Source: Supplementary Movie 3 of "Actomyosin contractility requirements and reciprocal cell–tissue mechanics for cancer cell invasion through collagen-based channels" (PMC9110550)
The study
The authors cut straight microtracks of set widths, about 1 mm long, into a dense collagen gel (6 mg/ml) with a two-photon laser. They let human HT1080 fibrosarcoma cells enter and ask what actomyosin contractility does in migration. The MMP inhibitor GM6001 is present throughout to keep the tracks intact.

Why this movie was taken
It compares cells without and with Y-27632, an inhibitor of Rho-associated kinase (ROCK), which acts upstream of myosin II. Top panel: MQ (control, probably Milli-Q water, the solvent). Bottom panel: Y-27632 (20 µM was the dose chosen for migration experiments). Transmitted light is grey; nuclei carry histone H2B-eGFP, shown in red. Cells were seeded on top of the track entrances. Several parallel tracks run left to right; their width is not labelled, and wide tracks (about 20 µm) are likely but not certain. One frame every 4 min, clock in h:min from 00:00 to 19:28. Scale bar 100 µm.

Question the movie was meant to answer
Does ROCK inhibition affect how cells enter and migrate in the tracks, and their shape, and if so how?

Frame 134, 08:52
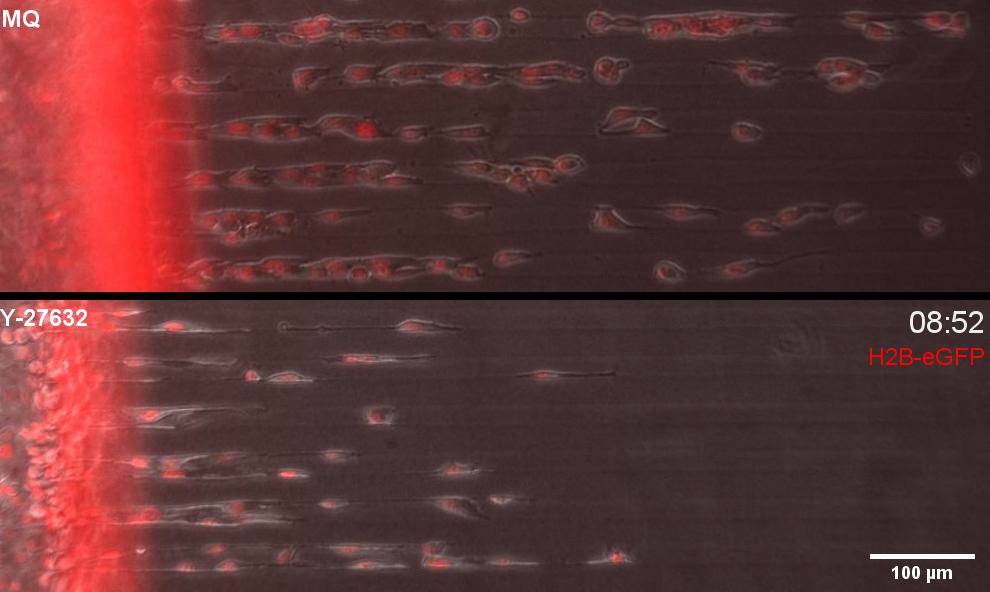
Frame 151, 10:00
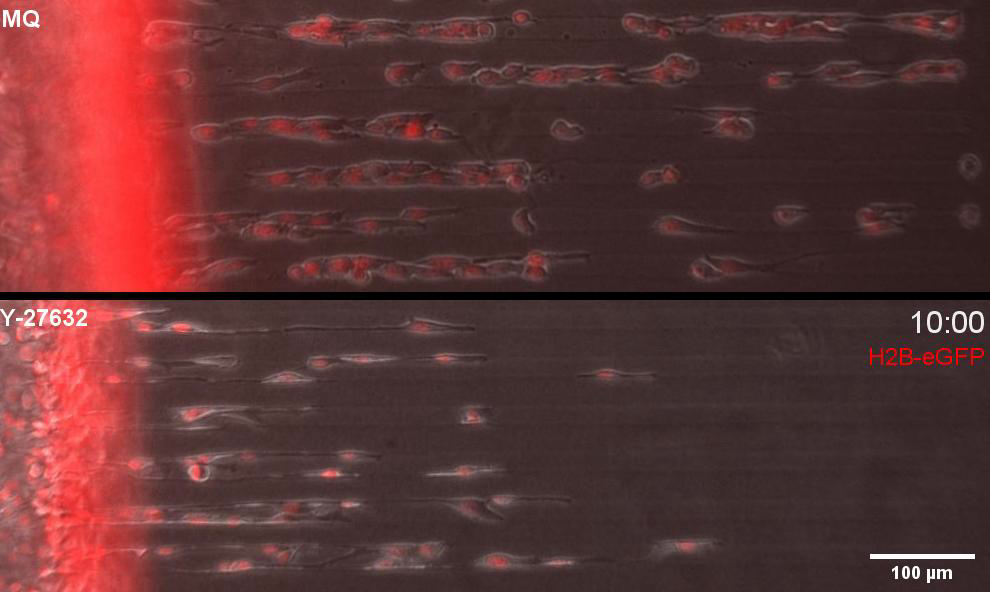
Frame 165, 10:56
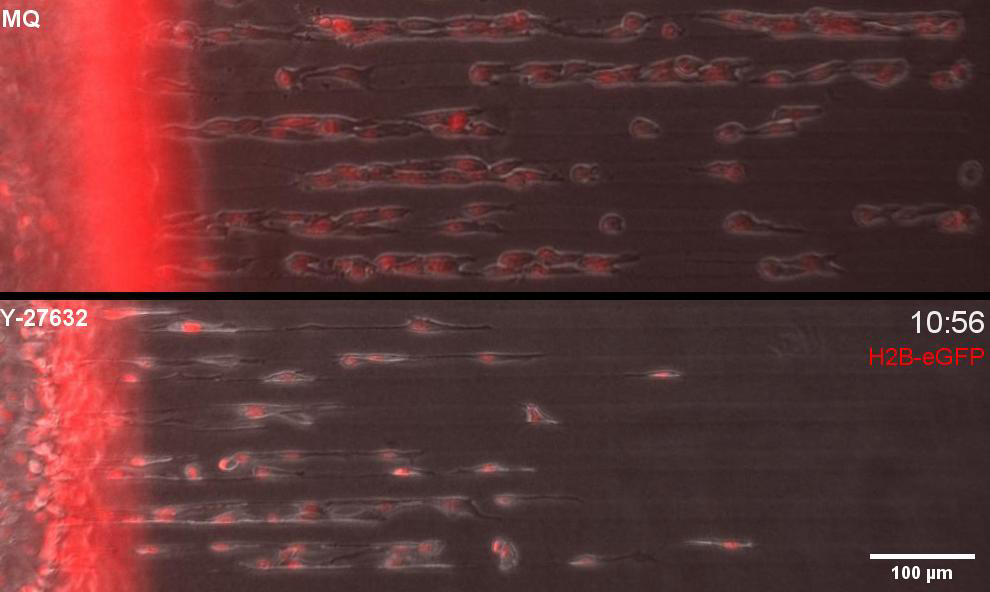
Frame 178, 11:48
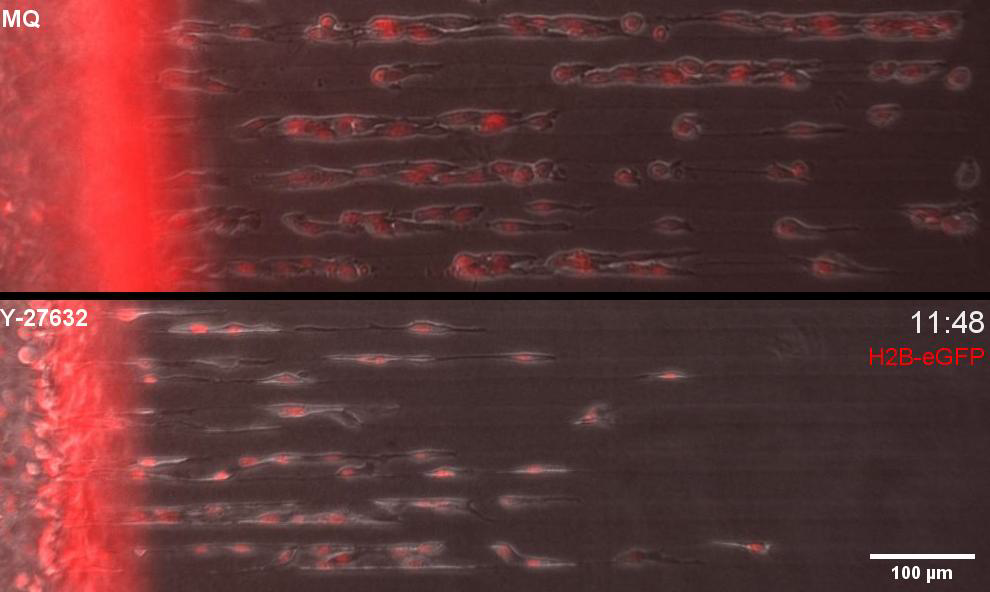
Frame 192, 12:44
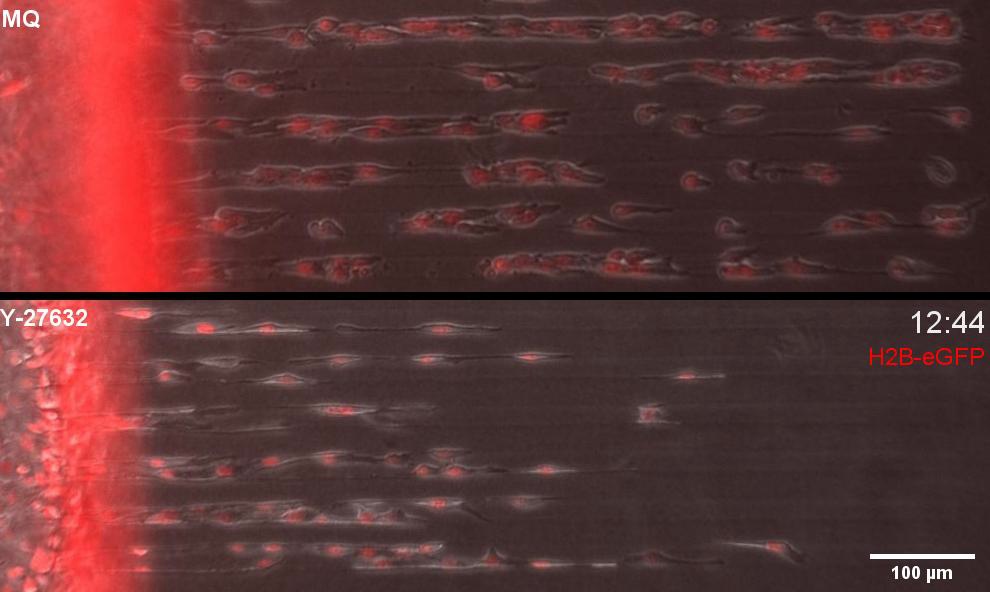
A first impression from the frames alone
The two treated cells that get deepest are the ones seen bridging or switching walls. Frames: the third-track treated cell is compact and often touches both walls (H, X or block shapes) while it travels fastest, roughly 08:52-15:28. It then draws out into a spindle along the track and slows clearly by 17:12-19:28. The deepest cell, in the lowest track, also crosses between the paired lines during its run. The lone single-wall leader in the second track stalls. Inference: with low ROCK activity, two-wall contact may let a cell brace, keep few trailing adhesions and couple nucleus to front, so track width relative to cell spread could matter more than drug dose. The third-track cell changes speed as it changes shape, which is stronger evidence than comparing different cells. Cause could run the other way, since a faster cell may simply be shorter. The sample is two cells.

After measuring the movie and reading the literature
Two-wall-spanning drugged cell ran fast, then stalled anyway
One ROCK-inhibited tumour cell ran steadily for about nine hours at about the speed of untreated cells while spanning both walls of its 20 µm channel, but it stopped for over two hours still spanning both walls and moved again as it stretched along one wall, so touching both walls does not by itself explain its speed.

A cell whose myosin activator is blocked should crawl poorly. In the treated panel most do, but two cells get further than the rest, and the first reader noticed that both bridge or switch walls. That is right, for two cells, one of them clearly. I tracked treated nuclei through the movie and scored contact with each wall. The third-track cell is a compact block spanning its roughly 20 µm track. It ran at 1.28, then 1.08, then 0.84 µm/min until about frame 236. Its best eight hours were the fastest of the treated tracks long enough to test, with no stalls. The paper's median is near 0.4 for treated and 0.7-0.75 for control cells in wide tracks. The lowest-track cell crossed from wall to wall and back.

The argument's strongest part came out against it. The reader said the cell slowed as it became a spindle. It stopped at frames 236-272 (0.05 µm/min) while still bridging both walls. Its rear did not move and one front corner grew from 22 to 51 µm along the lower wall. Only then did it become a spindle, and it moved again at 0.54 µm/min. In this one event, two-wall contact was not enough for speed. Nor is bridging required: the track 2 leader, used as the slow comparison, made bursts of about 1.0-1.7 µm/min on a single wall.

A modest link remains. Eight of ten isolated treated cells were faster in their own two-wall periods, by 0.18 µm/min on average (p=0.037). It weakens with time as covariate, disappears with depth, and is not significant without three leaders, cells 6, 15 and 54. Between cells there is no relation (58 segments, p=0.30). In controls 9 of 17 were faster on two walls, which is chance. No other movie holds treated cells in wide tracks, so one movie cannot separate a real effect from a few vigorous cells.

The source paper describes one- and two-wall cells in control tracks, but for wall deformation. It appears to print this very cell in Fig 4B without comment. The closest precedent is Dictyostelium: square cells touching both channel walls move steadily, about twice as fast as others, without needing myosin II. Breast cancer cells touching all walls of collagen tracks are also reported faster. What is left as new is one tumour cell with this form under ROCK inhibition, and its exit order.

The deciding test is 10, 15, 20 and 30 µm tracks with inhibitor and a membrane label, timing contact changes against nuclear speed. Bracing and adhesion are untested; nothing here measures force.

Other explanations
1. Cell-to-cell variation: two intrinsically fast cells happen to span (about 38%). For: no between-cell correlation; beyond x=500 px the two-wall advantage shrinks or reverses without these two cells (two-wall 0.45 and 0.18 against one-wall 0.36 and 0.23 µm/min). Against: the lowest-track cell averaged 1.0 on two walls and 0.54 on one, though time is confounded; without both cells the fixed effect is still 0.095 (p=0.024).
2. Time, depth or crowding: cells slow later and deeper, when more are on one wall (about 10% alone; contributes). For: covariates shrink the effect. Against: a trend remains with time (p=0.054). Depth is also a result of speed, so that correction may be too strong (inference).
3. Reverse cause, faster cells are shorter (about 5%). For: length-speed rho is -0.32 in the third-track cell. Against: 0.01 and 0.13 in cells 6 and 54, mixed in others. In the arrest, length was 50 µm at onset and rose afterwards.
4. Artefact (about 2%): no stage drift detected and no repeated frames; the cell is seen directly in checks. Phase halo can inflate the automatic wall score, mainly in track 1, which was left out of the statistics.

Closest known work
- NEAREST, PMC4262208 (opened by passages): Dictyostelium in 10 µm wide channels. Persistent walkers are rectangular, touch both side walls, move at constant speed about twice that of random walkers, and do not need myosin II. None were found in 20 µm channels, where those cells cannot touch both walls. Same: square two-wall shape, steady speed, low myosin dependence. Differs: small amoebae, microfluidic channel, alternating front corners; here a mesenchymal tumour cell in soft collagen, front corners not anticorrelated (r=+0.35), with a later arrest.
- PMC10729874 (opened by passages): restates that breast cancer cells touching all four walls of collagen microtracks move faster than cells touching fewer walls. Same: more wall contact, more speed. Differs: compares cells by confinement; the passages read report no ROCK inhibition and no one-wall/two-wall switching within a cell.
- PMC9110550 (opened): the source (above).
- PMC5662575 (found in a check, abstract only): contact guidance persists under myosin inhibition.
- PMC6244288 (found in a check, abstract only): disrupting traction shifts cells to dendritic protrusion.
LEFT AS NEW: one ROCK-inhibited fibrosarcoma cell with this form in a 20 µm collagen track, and its exit order (arrest while bridging, front extension on one wall, then movement).

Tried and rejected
- Shape change causing the slowdown: rejected, since arrest precedes the spindle by about 36-40 frames.
- Nuclear mid-channel position as a contact-free substitute: 4 of 5 isolated cells faster, but 12 of 23 among all cells (mean difference 0.00, p=0.89).
- Same test in MQ controls: contact 9 of 17 faster (p=0.28), nucleus 13 of 25 (p=0.38).
- Alternating front corners as in Dictyostelium: not seen (r=+0.35); 6 sign changes in the front difference and no clear rhythm in its autocorrelation.
- Nuclear long-axis angle as a shape readout: aspect ratios of 1.05-1.56 make it unreliable.
- Wall scoring in track 1: halo and crowding, excluded.
- No blind manual scoring. The automatic score for the far wall reads low (0.08-0.52) in the clear one-wall track 2 leader and high in the third-track cell. Nuclear tracks are segments, so 58 may overcount cells.

